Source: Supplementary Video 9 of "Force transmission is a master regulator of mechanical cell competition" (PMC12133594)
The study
The authors mix epithelial cell types that differ in the strength of their cell-cell adhesion, film them growing in contact, measure forces and stresses, and ask what decides which type keeps its place in the layer. Here the cells are MDCK (dog kidney epithelium): wild type (WT) and a line with E-cadherin, a cell-cell adhesion protein, knocked out (E-cad KO).

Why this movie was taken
To look at the behaviour of the actin cytoskeleton where the two cell types meet. It is live confocal imaging of a mixed culture on a glass-bottom dish, shown as a maximum projection in a single panel. Both markers are LifeAct, which labels actin filaments: white is LifeAct-mRuby in WT cells, green is LifeAct-EGFP in E-cad KO cells. All E-cad KO cells carry the marker, but the caption gives 60% for labelled WT cells, so dark areas may contain unlabelled WT cells. No drug is mentioned. There are 11 frames, 7.5 min apart; the printed clock runs from 0 to 75 min. Scale bar 20 µm.

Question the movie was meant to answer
How do actin and the cell edges behave over time at the boundary between the two cell types?

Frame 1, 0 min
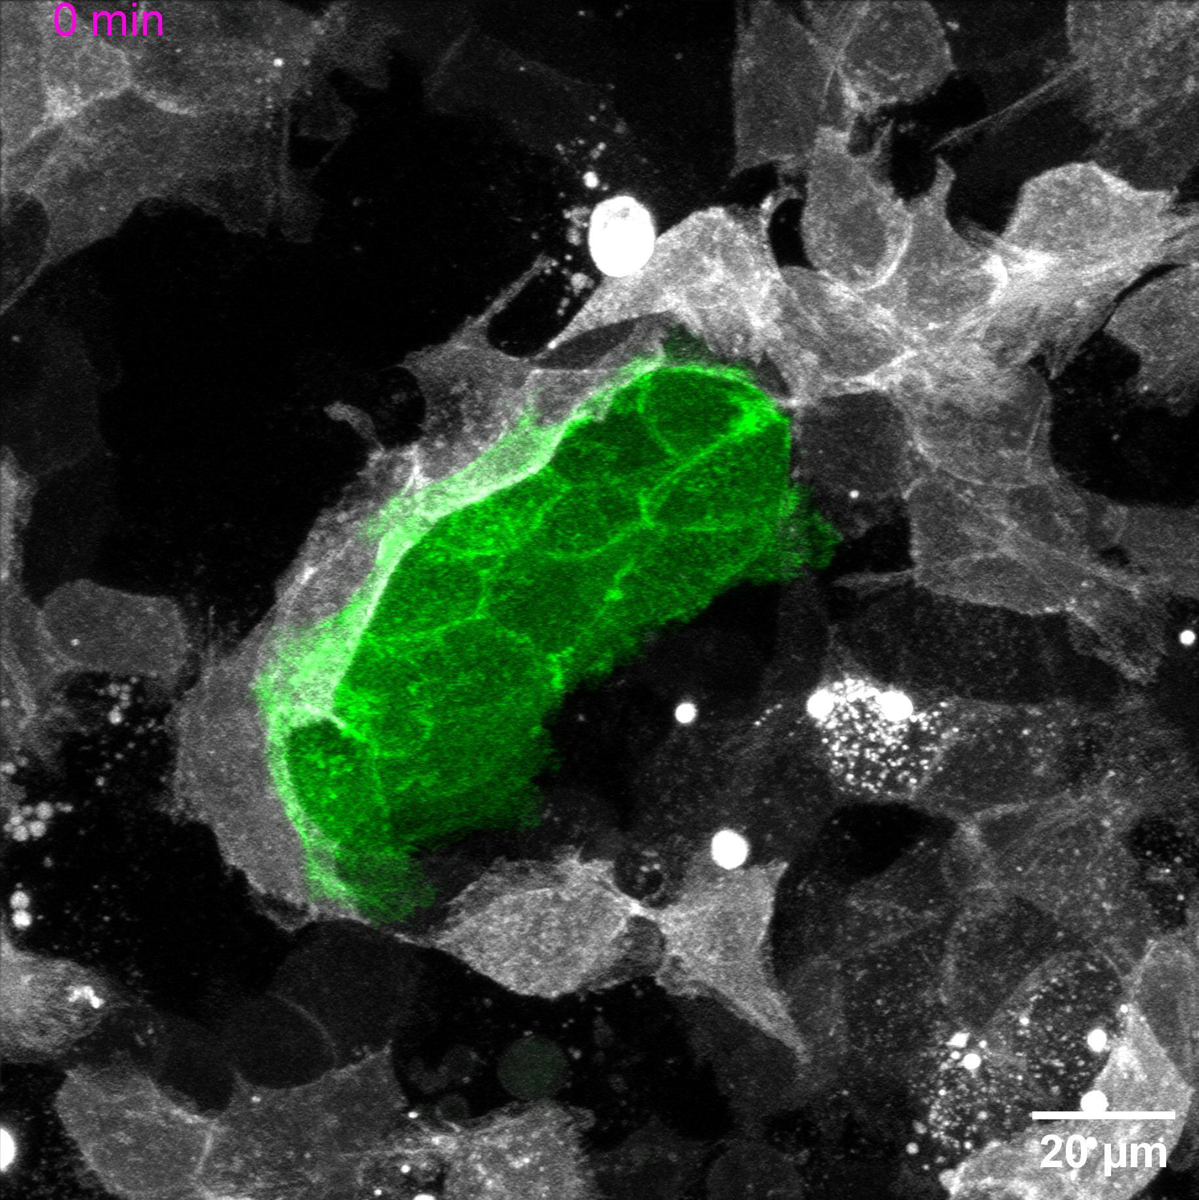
Two MDCK populations meet here: WT cells, and an island of roughly ten E-cad KO cells that they partly enclose. In epithelia generally, E-cadherin joins neighbours and couples through catenins to cortical actomyosin, so junctions carry tension, while Arp2/3-driven lamellipodia and their substrate adhesions pull cells outward. Removing E-cadherin should weaken the first system while leaving the second intact; the movie probes how the two play out at the boundary.

The KO cells are nonetheless cohesive: LifeAct outlines continuous cell-cell contacts within the island, probably held by another cadherin such as cadherin-6, which MDCK cells are known to express. Along the enclosed flank, the WT cells gather their own LifeAct-mRuby into a smooth, nearly unbroken line at the edge facing the island. It runs past more than one WT cell, which suggests a tensed supracellular cable, though LifeAct does not report tension or myosin; any KO share of it is hidden by saturation. KO actin spreads up to about 11 µm past that edge as a ragged fringe overlapping the WT cells, so the contact is overlapping sheets rather than one abutting wall. MDCK cells are known to send cryptic lamellipodia beneath neighbours [PMC8784505]; KO lamellipodia under WT cells is my guess, because the projection gives no order. At the island's rounded end the KO cells carry a bright edge of their own. On the opposite, concave flank they extend broad, frayed lamellipodia toward dark territory that is partly occupied by dim WT cells. One frame cannot show which side is advancing.

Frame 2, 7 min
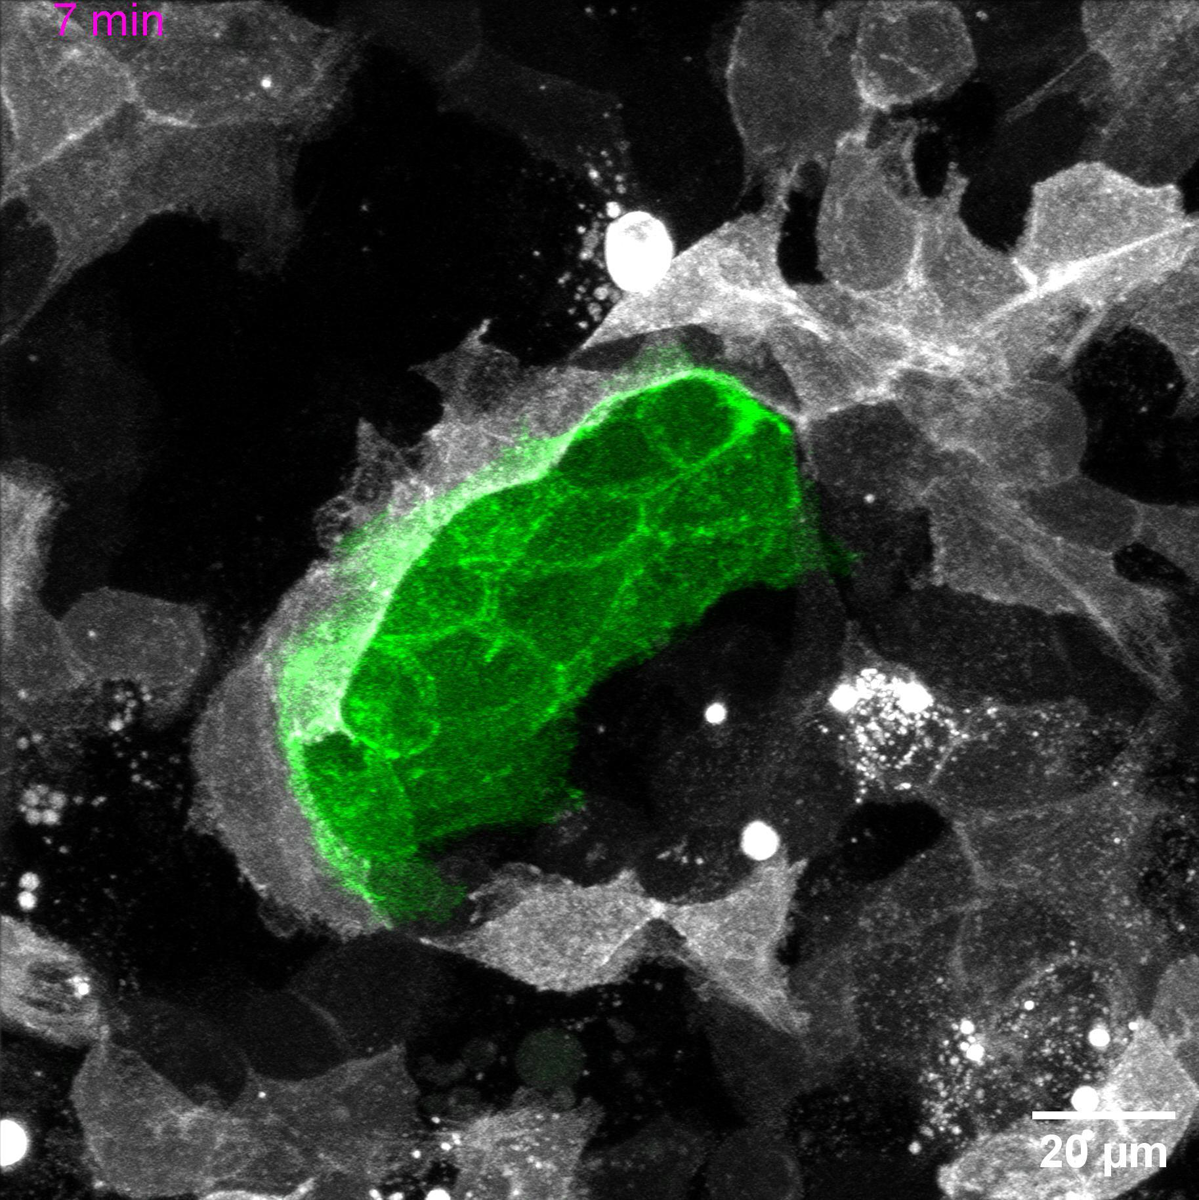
KO cells pushed their fringe further over or under the WT cells during these 7 min. Along the upper part of the enclosed flank its ragged margin moved outward by roughly 4–6 µm beyond the shared shift of the cells, probably by branched-actin polymerisation, and it lost little elsewhere on that flank. The WT cells kept their smooth actin line at the edge facing the island, so KO protrusion passes this edge without breaking it.

At the island's rounded end, the KO cells' ragged, partly doubled arc became a smoother, more even line. This fits filaments being bundled and pulled taut, probably by myosin II, though curvature alone does not measure tension. The KO cells thus seem to keep a contractile cortex and a protrusive edge side by side.

WT cells changed their outer margin: one withdrew a long, thin process to a short spike, and nearby edges became ruffled. Beyond the rounded end, WT cells gathered actin into brighter bundles. KO lamellipodia on the concave flank persist but show little net gain: island, debris and many neighbours shifted together, so stage drift or collective motion could explain most of their displacement.

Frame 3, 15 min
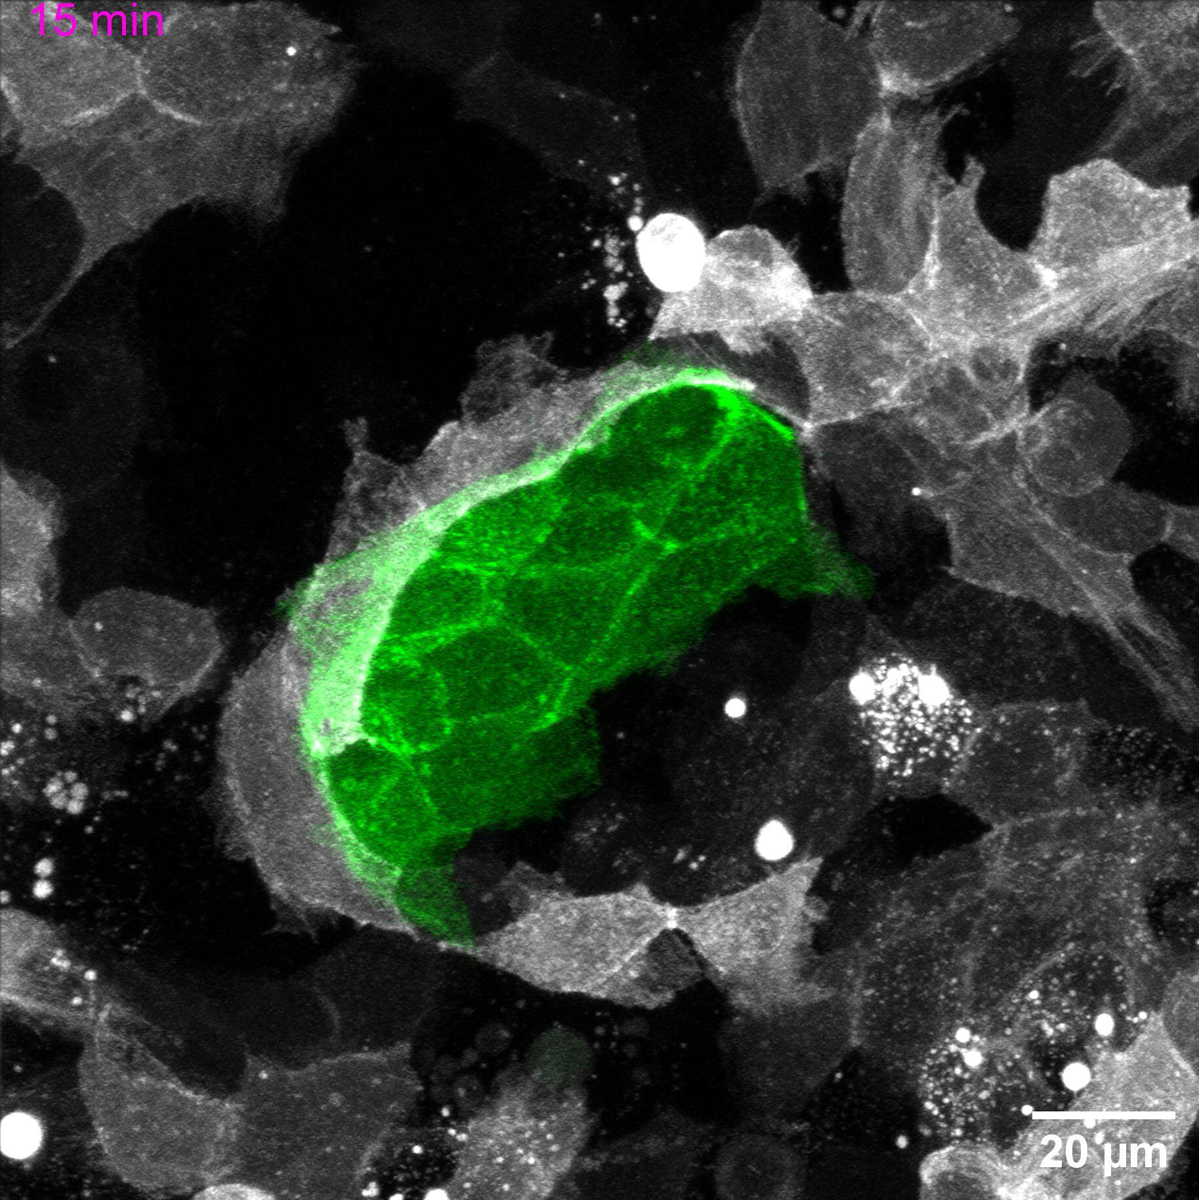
KO cells are reaching further beneath or over their WT neighbours at one place, while the boundary itself stays intact. On the upper part of the enclosed flank the KO fringe extended outward by several micrometres, even as the island and nearby debris shifted the other way, so drift cannot explain it. The fringe now reaches roughly the outer WT margin there, but it drew in by about 2–3 µm lower down, so total overlap hardly changed. At the island's opposite end, a thin KO process broadened into a fan, most likely through Arp2/3-driven branching. On the concave flank the lamellipodium beside the lowest cell drew back several micrometres while that cell's tip lengthened.

The WT cells' smooth actin line persists across this overlap, so KO protrusion passes the WT edge without breaking it. At the rounded end this WT line now continues as a bright strand lying against the KO cells' own line, so both populations contribute to the boundary's actin there.

The largest change is in WT: a bright, spread cell beyond that end retracted its processes and became compact, exposing a dimmer WT cell beside the island. Probably contractility overcame its adhesions, but one cell's recoil does not show that KO cells displaced it.

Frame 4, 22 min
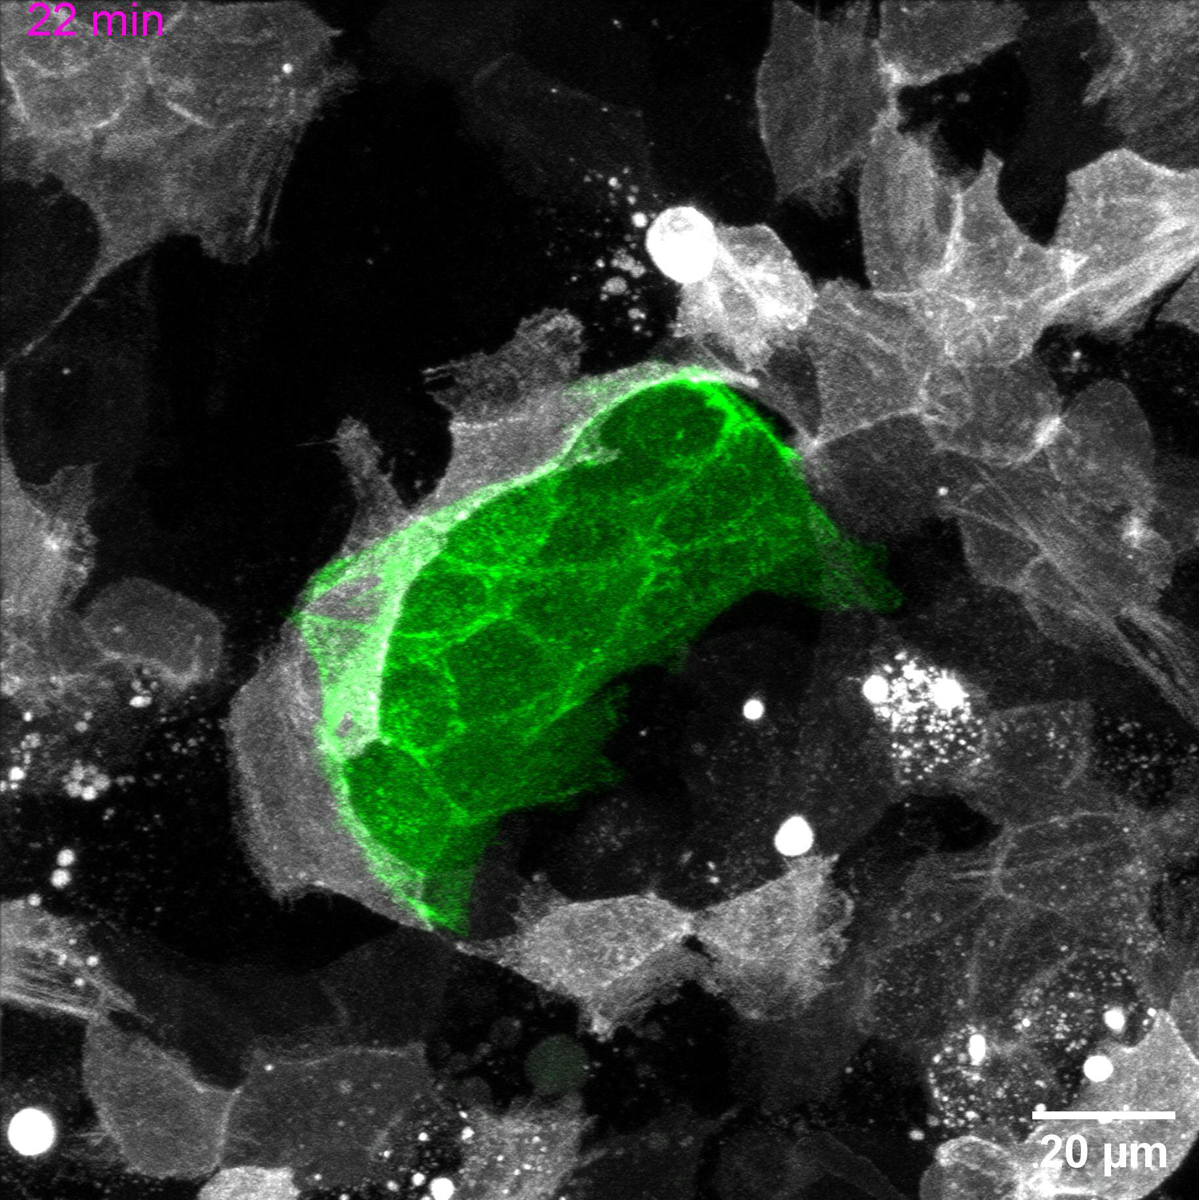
The boundary now behaves as a holding edge rather than a steady KO advance: measured against the shared shift of cells and debris, the KO fringe on the enclosed flank made no clear further gain. Its actin did reorganise, with a broad patch opening into brighter ribs around a triangular gap, probably as branched lamellipodial actin gave way to bundles.

WT cells yielded more. Their outer sheet along that flank pulled back, leaving a notch between a thin stalk and a ruffled lobe, so KO fringe lies almost at the free margin there. Retraction by weakened adhesions or contractility would explain this; KO pushing is not shown. WT cells are not purely passive: on the upper flank a short WT spur lengthened into a tongue that passes beyond the WT cells' own smooth actin line and onto the island, so overlap may run both ways.

KO protrusion continues at the end fan, which widened and advanced roughly 1–2 µm, while the opposite tip narrowed. At the shoulder the KO cells' own line stayed intact, although a slit beside the WT strand widened.

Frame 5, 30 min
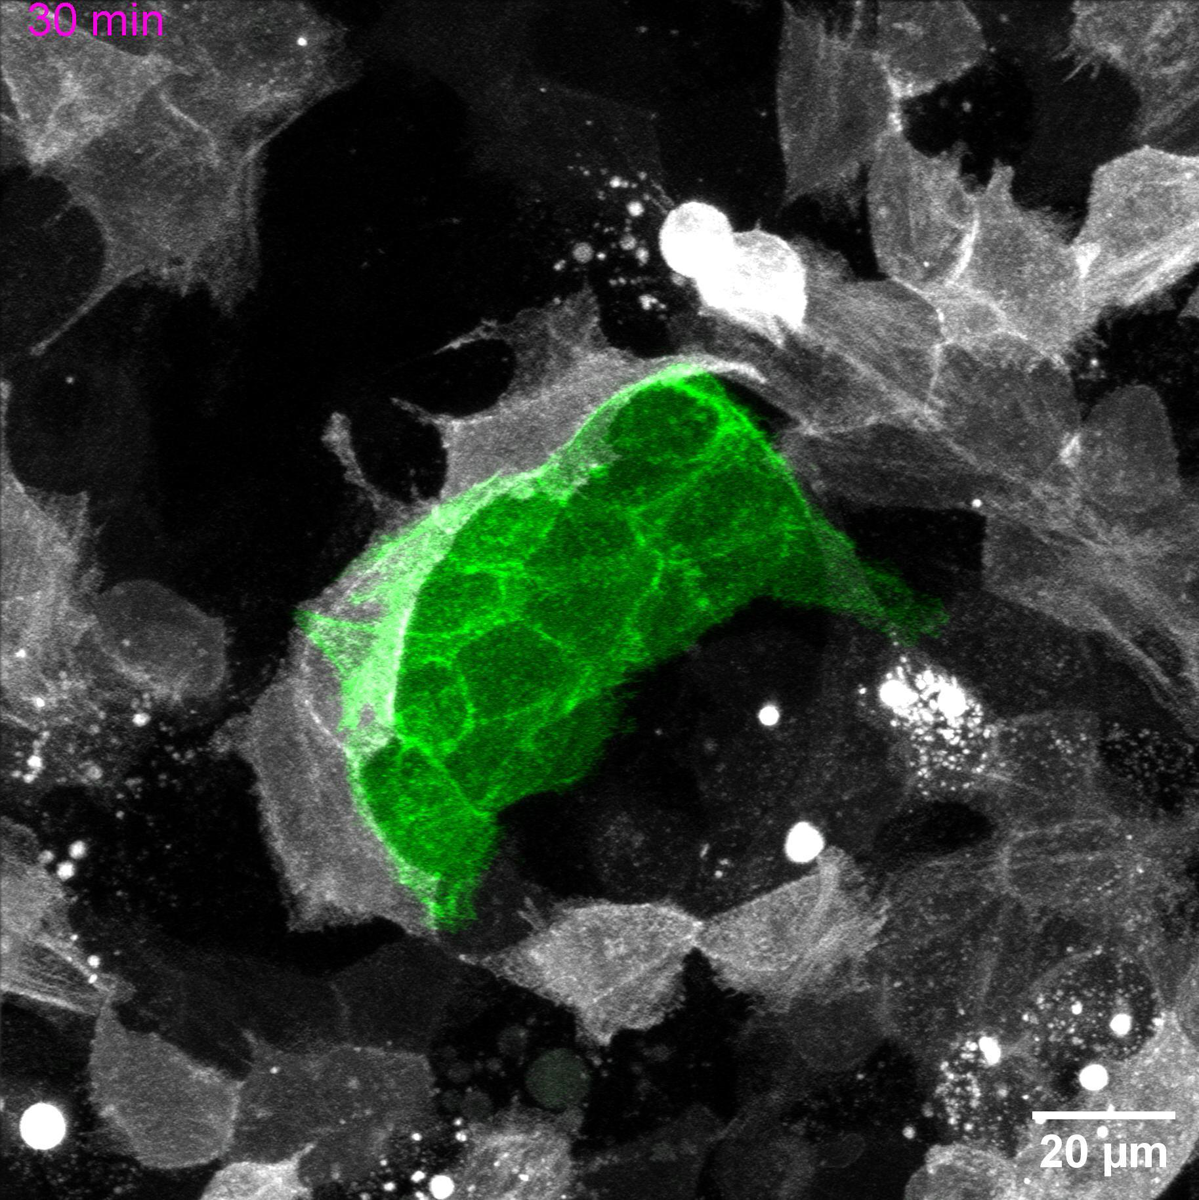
KO protrusion is now selective: the cells extended one end while giving up ground elsewhere. The end fan lengthened roughly 4 µm beyond the shared shift, drawing into a stalk with a frayed tip. The concave flank moved the other way: the broad lamellipodium beside the lowest cell drew back by up to about 9 µm and its edge became smoother, so the island lost more area than it gained. On the enclosed flank the fringe changed little; it hollowed slightly around one pointed corner that stayed put, as expected if adhesions there still hold.

WT cells countered along the upper enclosed flank, where their small tongue widened into a ragged sheet lying over or under the island, strengthening the case for overlap in both directions. Their smooth actin line persists behind this sheet, so WT cells, like KO cells, can hold a bundled edge while thin protrusion passes beyond it. WT cells' free margin kept thinning into spikes and strands.

Beyond the rounded end, the compact WT cell rounded sharply and brightened, probably through cortical contraction; mitotic rounding or extrusion are both possible. Neighbouring WT cells now show long aligned bundles there, suggesting they spread or stretched into its place.

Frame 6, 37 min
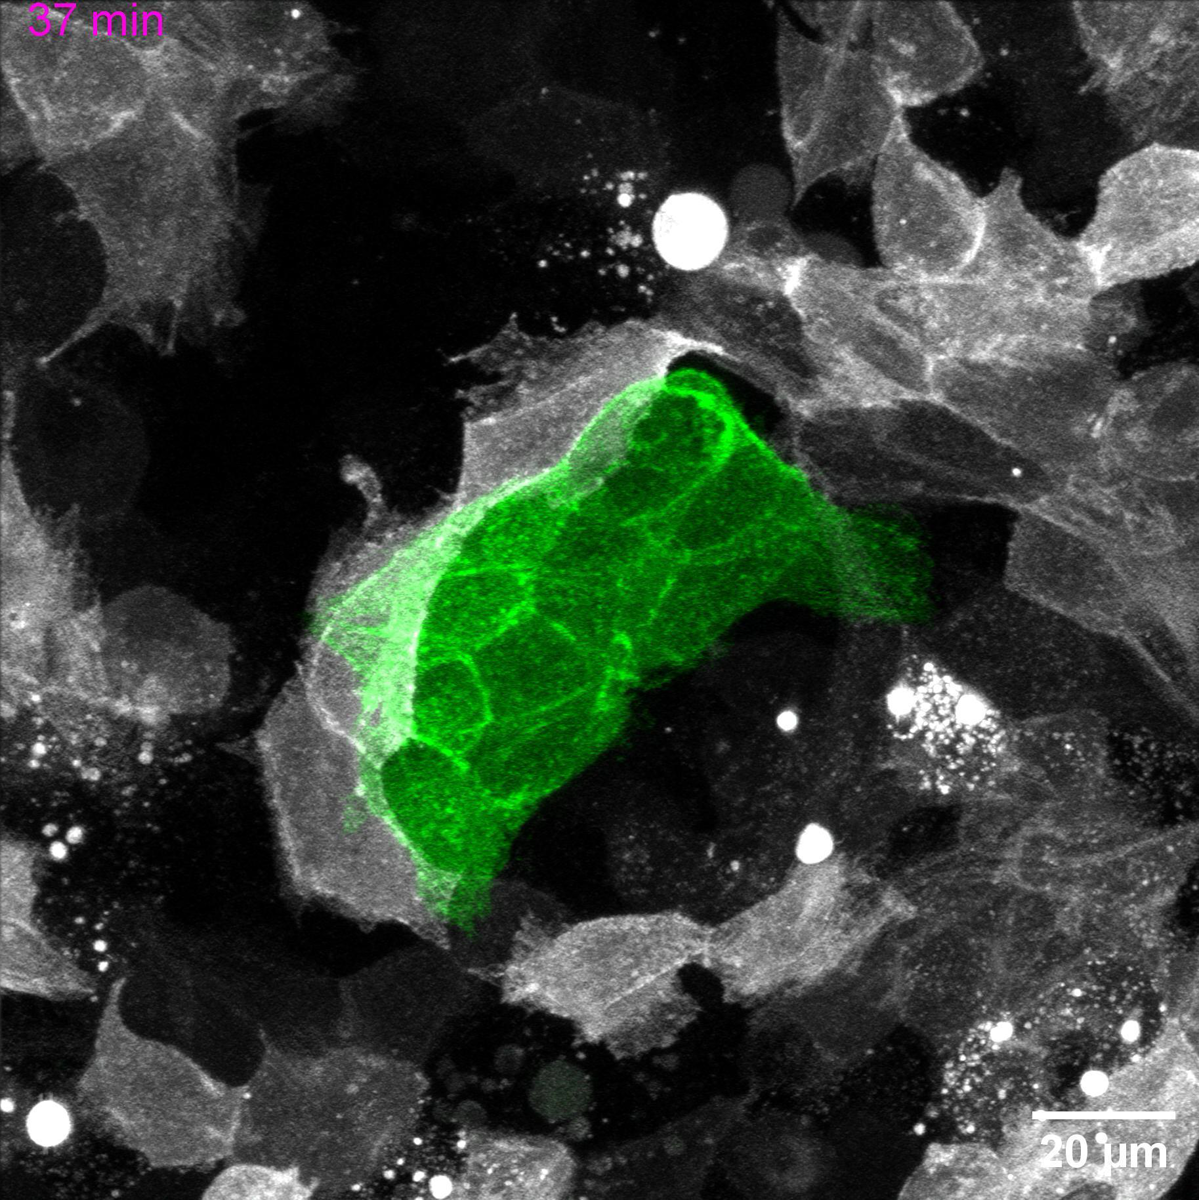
The WT layer probably lost a cell here. The compact WT cell has vanished beyond the rounded end, leaving only one smooth sphere where two bright rounded bodies had touched. Detachment or extrusion now seems likelier than mitotic rounding, though the projection did not capture the exit. WT neighbours line the site with bright junctional actin, probably contracting and spreading to seal it; nothing shows that KO cells caused the loss.

KO cells rebuilt their end protrusion: the narrow tip withdrew a few micrometres relative to its surroundings while the stalk spread into a fan about twice as wide, so leading-edge actin is turning over without steady advance. A new ragged KO fringe also crossed the line over the lower WT cell.

At the rounded end, the slit between KO cells and the bright WT strand widened, so contact there looks weak. Nearby, WT overlap along the upper flank spread further, while WT outer strands retracted into ruffles.

